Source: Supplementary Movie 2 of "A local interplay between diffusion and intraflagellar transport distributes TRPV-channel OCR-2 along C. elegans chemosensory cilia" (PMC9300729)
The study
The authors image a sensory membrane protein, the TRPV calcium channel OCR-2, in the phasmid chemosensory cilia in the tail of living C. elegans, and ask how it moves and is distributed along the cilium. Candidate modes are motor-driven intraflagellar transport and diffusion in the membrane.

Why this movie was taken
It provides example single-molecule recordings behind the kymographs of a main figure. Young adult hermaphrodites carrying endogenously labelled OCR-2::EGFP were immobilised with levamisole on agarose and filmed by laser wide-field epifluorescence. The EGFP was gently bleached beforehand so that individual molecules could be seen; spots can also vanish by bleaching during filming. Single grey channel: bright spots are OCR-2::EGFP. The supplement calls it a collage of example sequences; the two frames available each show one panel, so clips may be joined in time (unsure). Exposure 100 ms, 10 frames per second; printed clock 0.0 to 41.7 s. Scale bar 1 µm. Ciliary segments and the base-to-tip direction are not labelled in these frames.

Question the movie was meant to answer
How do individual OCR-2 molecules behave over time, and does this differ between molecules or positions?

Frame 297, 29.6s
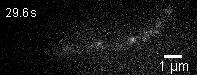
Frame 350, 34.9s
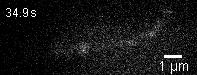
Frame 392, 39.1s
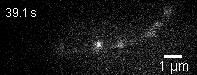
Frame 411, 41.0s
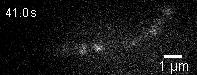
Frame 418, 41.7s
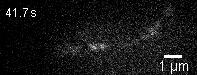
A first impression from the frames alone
Successive OCR-2 signals stop at nearly the same mid-proximal place. Frames show compact OCR-2::EGFP at almost the same axial position at 26.2-27.4 s, 29.6 s, 39.1-39.3 s and 40.5-41.0 s, within roughly 0.2 µm on the contact sheets. By the notes' tracking these are different occupants: one left on a run at 28.1 s, one arrived from the base side by 39.1 s, and one came from farther out by 40.1 s. The notes treat each pause separately. Repeated use suggests a fixed feature of membrane or axoneme (inference), for example the distal edge of a base-proximal zone, a scaffold, or a place where trains pick up and drop cargo. Chance is possible because spots are numerous and the span is short.

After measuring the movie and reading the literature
Repeated channel stops could be chance
In one worm cilium three of eight measured stops of a labelled sensory channel fall within about 0.2 micrometres of each other, but two of the three are probably one molecule leaving and coming back, and this many stops is too few to show a fixed stopping site.

What could not be tested comes first. Whether OCR-2 has a fixed stopping place needs stop positions from many cilia, and a marker for the segment boundary. This clip offers one cilium and eight measured dwells, and neither Movie 1 nor the other two clips could be registered to it.

Unwrapped along the cilium, the clip shows spot A lingering at 2.6-3.0 µm until 28.2 s, running outward at about 1.5 µm/s, lingering at 4.8, 4.4 and 3.8 µm, then running back to 2.62 µm. Spot B moves up from 1.8-2.0 µm and sits at 2.65 µm around 39.0-39.5 s. So 3 of 8 dwells lie within about 0.2 µm. The first reader's fourth stop, at 29.6 s, is noise.

The three are probably not three molecules. A can be followed out and back, although it dims near 30.5 s and another run crosses it at 34 s. Two tracks, then, share a place.

Is that more than chance? Eight random dwells cluster as tightly in 15-35% of simulations. Stricter versions weaken my reading: 8-20% with B's early dwells merged, and 5-12% for A twice plus B once. A site holding three of eight dwells would be detected only 37% of the time. The data neither show a site nor exclude a weak one.

The motion is mixed evidence. During its first dwell A wanders more than at 3.8 or 4.8 µm, unlike a held molecule. But B at the site is the steadiest dwell by median, over only six frames, and A on its return is also steady for six. Run C crosses without stopping. Drift, light and focus do not explain the place.

The source paper shows this clip as the rightmost kymograph of Fig. 2a and plots A in Fig. 3a, leaving and returning near 3.5 µm, with a gap. It reads the motion as directed transport mixed with saltatory movement. It does not comment on the coincidence. That position is near the boundary between proximal and distal segments in its simulation, so a regional change of motility is the main rival. In the nearest other paper opened, turns of IFT-dynein showed no hotspot, but that is a different molecule and event.

I conclude that the positions are real, the claim of different occupants is only partly right, and a fixed site is not supported. Chance remains likeliest, at about 68%. The authors' 185 deposited trajectories could settle it.

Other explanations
1. Change of motility over a region near the proximal/distal segment boundary, not a point: about 22%. For: in the paper's coordinates the dwell lies at about 3.4-3.8 µm (read by eye), close to the 3.5 µm boundary of its simulation; motility differs between segments. Against: stops also occur at 3.8, 4.4 and 4.8 µm on my scale; C runs through. The boundary is not marked in this cilium.

2. Fixed scaffold or train pick-up/drop-off point: about 8%. For: B and returned A agree within 0.03 µm and are steady for 6 frames each; exact pattern has 5-12% chance. Against: first dwell wanders, C does not stop, 5 of 8 dwells elsewhere, broader nulls 8-35%.

3. Light, focus or drift artefact: about 2%; measured and not supported.

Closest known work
PMC9300729 (source, opened): shows this very trajectory and explains such motion by diffusion, subdiffusion and intermittent train binding. Left over: only that two tracks' stops coincide, uncommented.

PMC5331336 (opened in passages), nearest other paper: single IFT-dynein in C. elegans cilia pauses (13-14% of directed trajectories); the histogram of 34 anterograde-to-retrograde turns shows no hotspot. Differs: a motor, and turns rather than long dwells; it does not test OCR-2 stop positions.

PMC3736543 (opened in passages): SSTR3 and Smoothened mostly diffuse with brief runs and weak train coupling in mammalian cilia; no fixed stopping site in the passages read.

PMC11043347 (abstract only): sequential loading onto IFT trains at the base; different place.

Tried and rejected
Occupant at 29.6 s: rejected as noise. Drift, uneven light and focus: not supported. Clustering beyond chance: not shown; 5-35% depending on null and span, and the test is weak for three dwells. My earlier argument that molecules at the place wander more than elsewhere: narrowed to the first dwell, since B and returned A are steady. My earlier statement that Movie 1 shows no tracks: corrected to streaks visible, single tracks not resolved.

